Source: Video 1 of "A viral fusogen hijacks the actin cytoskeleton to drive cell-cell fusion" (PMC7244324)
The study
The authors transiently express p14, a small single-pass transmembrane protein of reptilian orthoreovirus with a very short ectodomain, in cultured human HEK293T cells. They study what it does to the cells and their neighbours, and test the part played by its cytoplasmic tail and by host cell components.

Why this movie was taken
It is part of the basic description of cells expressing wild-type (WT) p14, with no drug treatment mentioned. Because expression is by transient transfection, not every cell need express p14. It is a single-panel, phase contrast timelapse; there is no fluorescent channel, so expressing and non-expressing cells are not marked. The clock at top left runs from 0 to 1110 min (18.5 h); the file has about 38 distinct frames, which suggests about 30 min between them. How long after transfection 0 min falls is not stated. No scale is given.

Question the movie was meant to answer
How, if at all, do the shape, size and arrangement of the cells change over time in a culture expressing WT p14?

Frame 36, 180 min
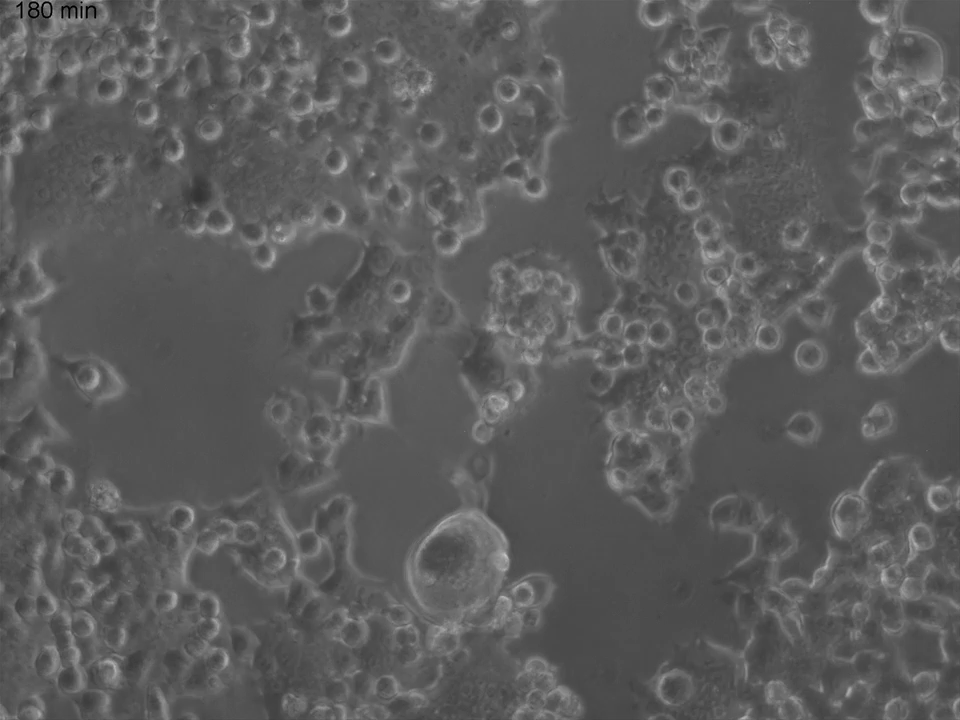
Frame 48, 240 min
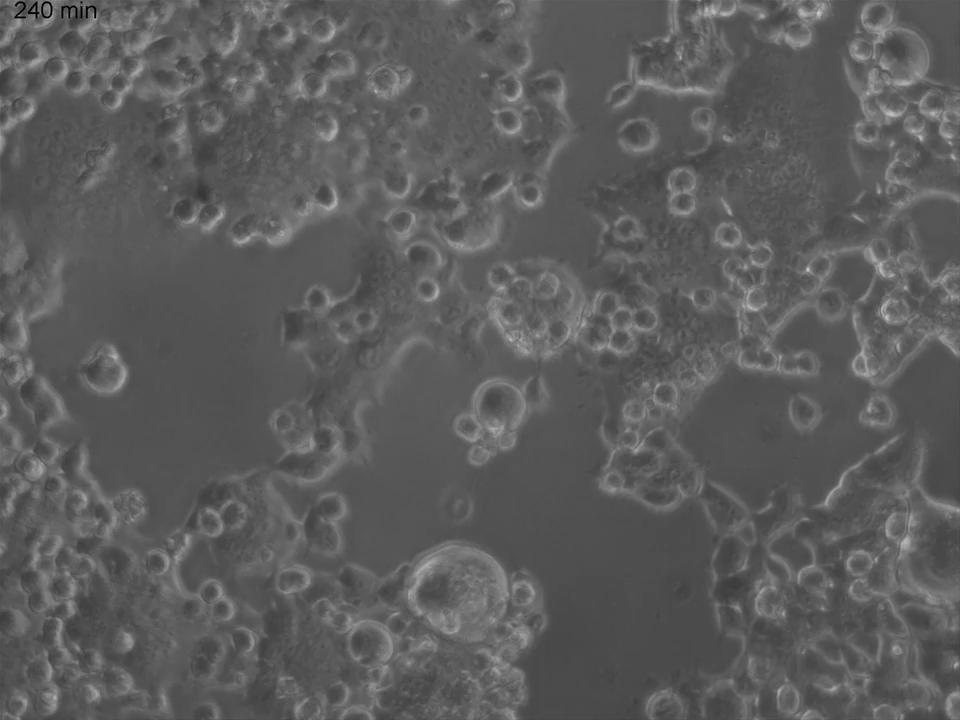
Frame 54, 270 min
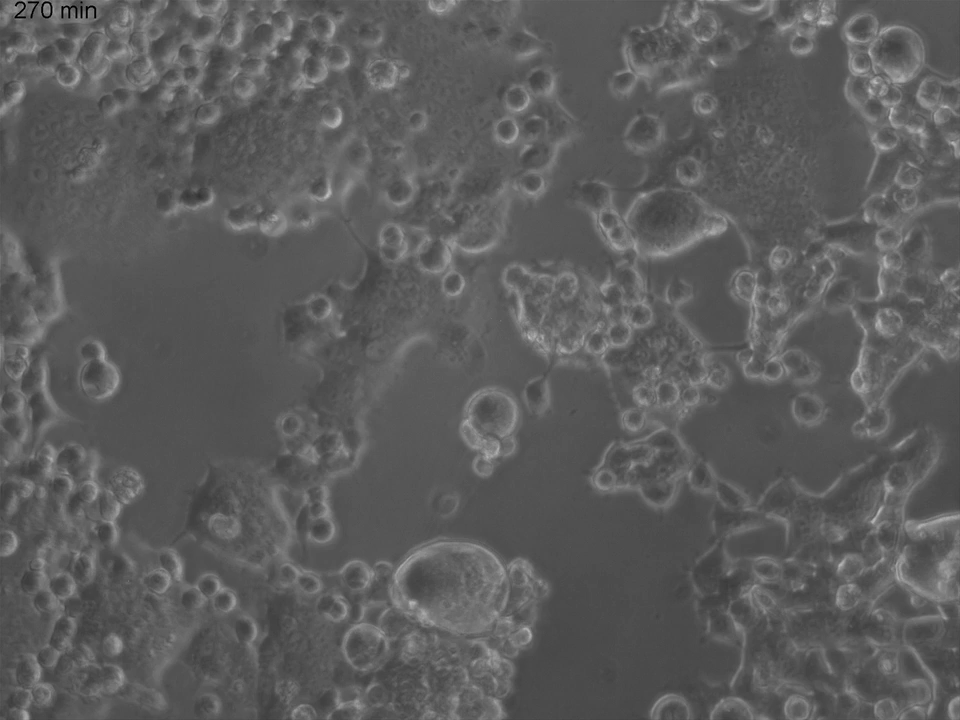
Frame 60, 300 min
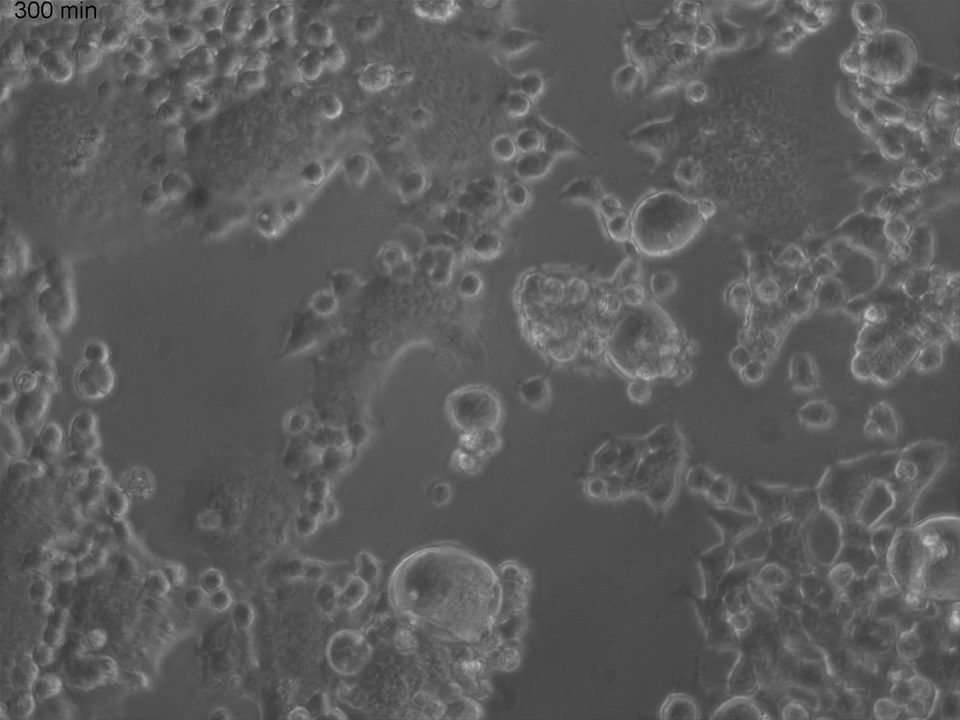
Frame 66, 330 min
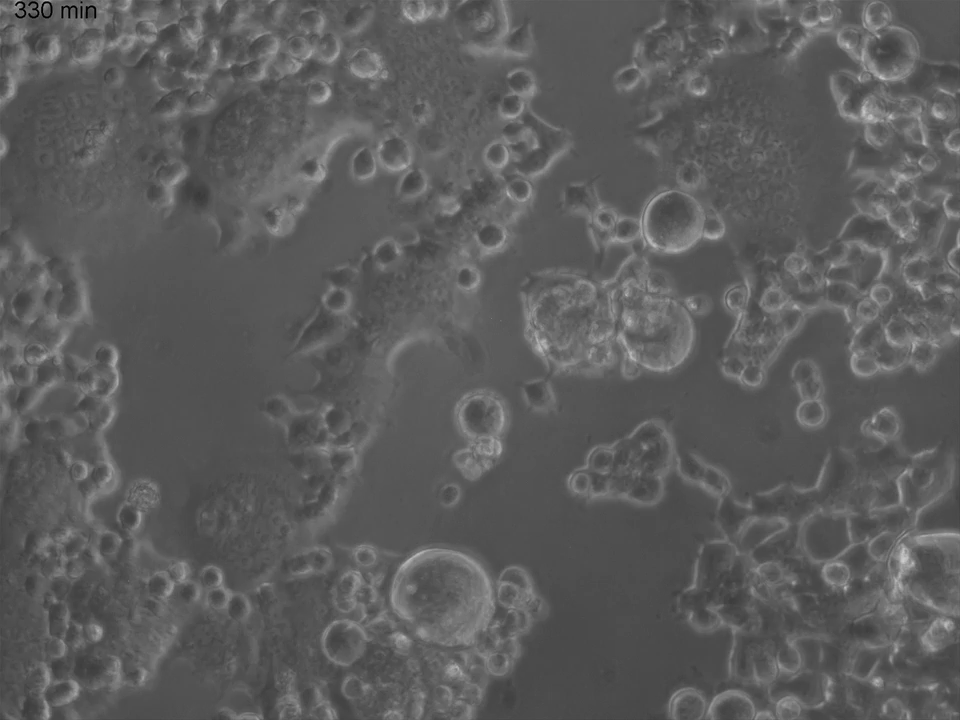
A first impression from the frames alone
Rounded states last a similar few hours; could they be whole-syncytium mitotic rounding?. At 30 min sampling, the large lower body is round from about 180 to 330 min, the body below the central cluster from 240 to 390 min, the upper one from about 300 to 420 min, and the central half from 300 to 480 min. Their sizes differ greatly, but the durations all fall at about 2-3 h. Entry and exit are usually complete within one or two intervals, no lysis follows, and nucleus-like profiles blur while the body is round. From established work, nuclei sharing a cytoplasm can enter mitosis together, and mitotic cells round up and later respread. The inference is that a syncytium may round as one mitotic unit, with the lobed exit as failed cytokinesis. This alternative to purely mechanical adhesion failure was not considered in the notes. Evidence against it: the small body rounds again by 600 min, the upper-right sphere stays round much longer and re-rounds within about 90 min, and one sheet first pulled itself into a teardrop.

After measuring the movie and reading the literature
Giant fused cells ball up, then flatten again
At least nine giant cells made by a viral fusion protein ball up, five of them for about three hours, and three clearly break into lobes before flattening or regrouping, which could be a failed group cell division or simply lost grip, and the movie has no chromosome marker to tell which.

A cell entering mitosis rounds up, divides and flattens again. The first reader asked whether giant fused cells in this culture do so as one unit, because four of them stay round for similar times. The deciding tests are missing: no chromosome marker, no phospho-histone H3, no CDK1 inhibitor and no control phase movie. My pixel substitutes failed their controls.

What is seen is this. All four bodies are real, round for 6, 6, 6 and 7 images at 30 min spacing, about 2.5-4 h. Adding the bodies the reader left out, 5 of the 7 unclipped ones with both ends seen last 5-7 images. The other two last 2 and 14, and the longest is no larger than one of the typical ones. A common duration is therefore a tendency in one field, not a rule. Two isolated single cells, 2 of 2, stay round for two images and then become two, so the five similar syncytia stay round 2-3 times longer than ordinary division.

Exit is the more telling stage, and it is mixed. By eye, 3 of 9 exits turn from a smooth body to many lobes within one interval, 4 show no lobes, and 2 are unclear. Two of the three lobed bodies are flat again within an hour; the third stays in pieces for about two hours before one envelope returns. A blob count rises in the three lobed bodies and not in two unlobed ones, but over larger areas. Bright-edge area rises at 7 of 8 exits, yet flat syncytia that never rounded score as high, so it does not measure lobes.

Many furrows that form together and may regress are known in fused Dictyostelium cells with synchronous mitosis. The alternative is that a contracting syncytium loses its grip and blebs as it respreads; interphase cells losing adhesion round in a way that superficially resembles mitosis. Tethers and a teardrop before rounding, unlobed exits, the 2- and 14-image cases and early re-rounding favour it. In the nearest paper, VSV-G-fused cells show threefold fewer phospho-H3 nuclei and 88-95% of fused cells stay intact.

I put mitosis at about 40% for the three lobed bodies, level with mechanical detachment, and claim nothing for the rest. The source paper, in the passages and figures opened, reports only syncytium growth. What is left as new is the description; the cause is untested. H2B imaging or phospho-H3 staining of rounded syncytia would decide.

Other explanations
1. Interphase contractile detachment and blebbing respread, about 40%. For: teardrop and tethers in A, D pulling off its neighbours; 4 of 9 exits not lobed; F round 14 images and H 2; interphase HeLa cells losing adhesion round over about 15 min in a way that superficially resembles mitosis (PMC10165398); cells respreading from suspension often bleb (established knowledge). Against: it gives no reason for 5 of 7 bodies sharing a duration, or for a smooth sphere turning lobed in a single interval. The movie does not test adhesion or contractility either.

2. Mixture: A, B, D mitotic, F and H mechanical. This is contained in the two entries above and fits the spread of durations.

3. Lobes are separate small cells uncovered as the sphere collapses, or pieces that really separated, about 15%. For: small cells surround A and D; B stays in pieces for 120-150 min (420-540) before one envelope returns. Against: A's lobes cover the former sphere outline at 360 and are mostly gone by eye at 390, though the blob count there only falls from 16 to 12.

4. Selection and coarse sampling, about 5% as the whole story: the reader's 4 of 4 becomes 5 of 7 in the wider census, from one field and +/-30 min timing.

5. Focus, drift or splicing artefact: rejected for the rounding itself; clock-labelled images, neighbours in focus, exits at different times (360 to 510 min). A and G do leave in the same interval.

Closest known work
Nearest: PMC8302681 (opened), VSV-G-fused cells. Same: asks whether syncytia made by a viral fusogen enter mitosis or divide, 293T included for division; 88-95% stay intact and phospho-H3 falls threefold. Differs: acid-triggered fusion; no whole-syncytium rounding and respreading in the returned passages.
PMC7349700 (opened): electrofused Dictyostelium; nuclei divide synchronously, many furrows start at the border and some regress or arrest; cites unilateral furrows in electrofused PtK1 cells. Differs: organism, fusion method.
PMC10165398 (opened): single interphase HeLa cells round on losing adhesion; supports the rival. 
PMC13500464 (opened): p14 syncytia and interferon; no mitosis or rounding passage returned.
PMC8530504 (opened): micronuclei in spike syncytia; matches for the mitosis words only in references.
PMC6721694 (not opened; search opening only): multipolar division of polyploid cells, some from fusion.
From memory, a lead only: synchronous mitosis in Sendai-fused HeLa cells (Johnson and Rao 1970).
Left as new: only the description that p14 syncytia in one field round for about 3 h and respread, 3 of 9 through lobes; the mitotic cause is not shown.

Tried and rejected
Nuclear texture before and after rounding: also changed in the never-rounded syncytium. Bright-edge fraction as a lobe measure: rises at 7 of 8 exits measured (A-E, G, H; not F), but flat syncytia and unfused cells score as high, so it is not specific. For I it fell from 0.20 to 0.09 and rose to 0.18, uninterpretable. Blob count: separates A, B, D from C and G but unequal areas weaken it, and blob size is the same in round images. Ring detector: good for B, G, F and the dividing single cell, unreliable for A outside 210-330 and D at 390-420. Earlier claims withdrawn: G lobed, E probably lobed, lobes of measured single-cell size. Video 2 too short. Ten searches found no report of mitotic rounding of p14 syncytia, within open papers and titles or abstracts.

